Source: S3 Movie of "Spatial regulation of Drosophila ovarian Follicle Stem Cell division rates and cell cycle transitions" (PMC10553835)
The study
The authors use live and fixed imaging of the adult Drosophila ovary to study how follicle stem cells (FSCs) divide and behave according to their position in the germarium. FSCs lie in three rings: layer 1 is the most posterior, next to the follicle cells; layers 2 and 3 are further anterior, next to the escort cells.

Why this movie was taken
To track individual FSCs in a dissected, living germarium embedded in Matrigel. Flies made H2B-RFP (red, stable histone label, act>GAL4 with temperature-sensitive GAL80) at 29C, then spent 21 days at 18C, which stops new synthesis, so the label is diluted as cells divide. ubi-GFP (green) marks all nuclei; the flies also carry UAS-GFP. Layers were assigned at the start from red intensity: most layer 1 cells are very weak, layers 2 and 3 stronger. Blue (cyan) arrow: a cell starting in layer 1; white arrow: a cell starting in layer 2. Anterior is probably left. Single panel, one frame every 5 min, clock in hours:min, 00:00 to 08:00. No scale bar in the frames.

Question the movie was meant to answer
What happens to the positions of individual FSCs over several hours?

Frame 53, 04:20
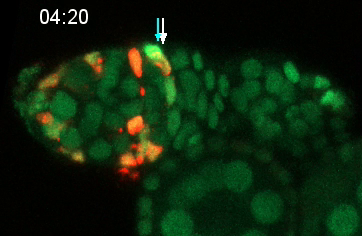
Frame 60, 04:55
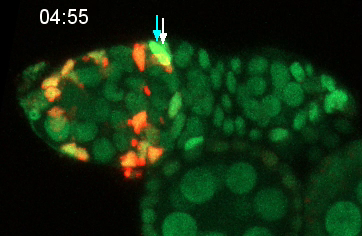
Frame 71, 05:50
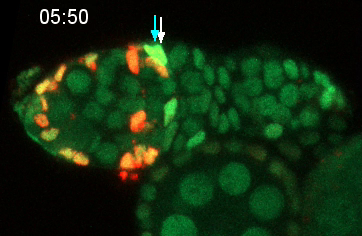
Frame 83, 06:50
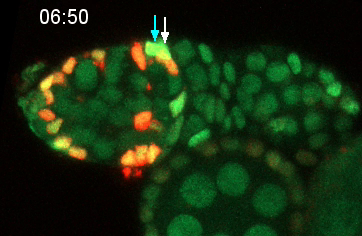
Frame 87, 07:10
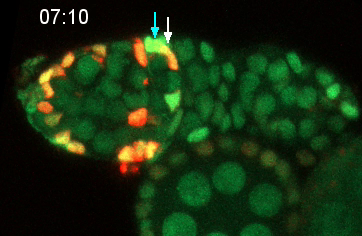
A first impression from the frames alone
Neighbouring germline nuclei lose their boundaries one after another, and then a group goes together and does not recover. Seen: three large anterior germline nuclei lose their outlines near 03:40, 04:35 and 05:30. The sites are adjacent and run from the tracked-FSC side toward the opposite wall, with gaps of roughly 55 min. Several central nuclei then vanish together around 07:20-07:25, leaving a large area of diffuse GFP that is still empty at 08:00. RFP landmarks stay sharp, so depth alone is a poor explanation. Established: cells of a cyst divide synchronously, whereas germline stem cells and cystoblasts divide singly, so this fits early germline mitoses followed by a cyst mitosis. Inference: the diffuse phases look too long for normal mitosis. This could be mitotic delay or arrest in culture, nuclear rupture, or cyst death. The orderly spread between neighbours might also mean a local stress or signal passing between them, though three events cannot exclude chance.

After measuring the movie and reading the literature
Fly germ cells dividing, perhaps slowly, in culture
In one cultured fly ovary, five germ-cell sites (four single spots and one group) lost their glowing nuclei and the glow spread into the cell, as expected of dividing germ cells with this marker; whether these divisions were abnormally slow is untested.

Mitosis is the best explanation here, but it is inferred: the movie has no germline chromatin, spindle or death marker, and shows one plane of one germarium.

The losses themselves are real. Three large anterior nuclei vanish at about 03:40, 04:35 and 05:25, a fourth spot that the first reader missed at about 05:45, and a group of smaller nuclei between 07:20 and 07:25. At 5 of 5 sites the dark gaps brighten as the nuclei fade, more than in any control disc elsewhere in the germline in the same frames. A focus change alone would not do that, so GFP has left the nucleus for the cytoplasm. Against full conservation, disc means at radius 20 still fell 4-19%.

The marker is a nuclear-import GFP. Female germline stem cells make their nuclear envelope permeable in mitosis, and live work has used that moment to time entry into division; cystoblasts and cysts were filmed dividing too. Nuclei return at 2 of 5 sites, weakly at 1, and recovery could not be timed at 2. S4 shows one similar event in 1 of 2 testable movies. Simultaneous loss in the group fits one interconnected cyst.

Three parts of the original claim weaken. 'Does not recover' is untestable, because the movie ends 35 min after the group's loss. The order among neighbours has a one-in-three chance of arising by accident, and three or more divisions among three cells in eight hours about 20%. The sharing of timing between stem cell and cystoblast is known.

One measurement is awkward for the mitosis reading. The fourth site recovers and then goes flat again with the group about 95 min later. One cell should not divide twice that fast; a neighbouring cyst moving in would explain it, but this is untested.

Slowness is open. All 3 sites that could be timed exceed the published 20-22 min: about 50, about 55, and 75 min or more. Plane shifts at frames 51-54, daughters forming out of plane, and the time NLS-GFP needs to return could account for this. I put true slowing at about 40%, and a reportable germline effect at 13%. Long culture or light are possible causes, neither tested here.

The nearest opened paper, PMC8489027, already describes the event; only the longer diffuse phase would be new. The source paper does not discuss it in the passages read, though Fig 5G at 8:00 contains the empty patch; S2 Fig and the searched review files add nothing on it. Full z-stacks would settle the matter.

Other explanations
1) FOCUS CHANGE alone, about 3%: against, gap brightening at 5 of 5 sites exceeds all controls and neighbours stay sharp; for, the plane does shift at frames 51-54 and 97, which can distort recovery times. 2) NUCLEAR RUPTURE OR CELL DEATH, about 5% for A and E, about 10% for B, C and D: for, B stays weak, C is untimed, D is empty at the end; against, no shrinkage or fragments, and nuclei return at 2 of 5. 3) MITOTIC DELAY OR SLOW RE-IMPORT added to mitosis, about 40%: for, about 50 min at A, about 55 at E, 75 or more at B (3 of 3 timed) against a published M phase of 20-22 min and about 18-27 min for one S4 event; against, one plane, NLS-GFP refills only after telophase, and daughters can reform elsewhere. Cause (culture, light) is untested. 4) SIGNAL BETWEEN NEIGHBOURS, about 3%: three sites fall in linear order by chance 1 time in 3; three or more divisions among three cells in 8 h has about 20% chance; all three within 110 min about 4%, but that window was chosen after seeing the data. GSC/cystoblast pairs share timing anyway.

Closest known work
PMC8489027 (opened by passages) is nearest: live female germline, permeabilisation as mitotic entry, M phase 20-22 min, cycle about 15.5 h, cystoblast and cyst divisions, movies to 16 h. Same event, different marker (GFP::Par-1 entering rather than NLS-GFP leaving). What is left as possibly new is only the longer diffuse phase at 3 sites in one germarium. PMC11586520 (not opened, abstract): GSC mitosis with intact but permeable envelope. PMC10620154 (not opened, abstract): strong light prolongs mitosis in human cells. PMC12716865 (not opened, abstract start): non-apoptotic death in germline cysts, the rival for D.

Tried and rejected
Focus change as full cause: rejected by control discs. Repeated or spliced frames: none. Spatial wave: order chance 1/3 and a fourth single event was missed by the reader. 'Group does not recover': untestable. My earlier guess of 30-45 min for E did not hold; CV gives about 55 min. Peak-ratio tracking at B and C was unreliable because neighbours enter the disc. S4 flat-patch detector also flags posterior patches, so that event rests on eye plus its anterior position. Searches on germarium death, insulin and germarium live imaging gave no closer match.

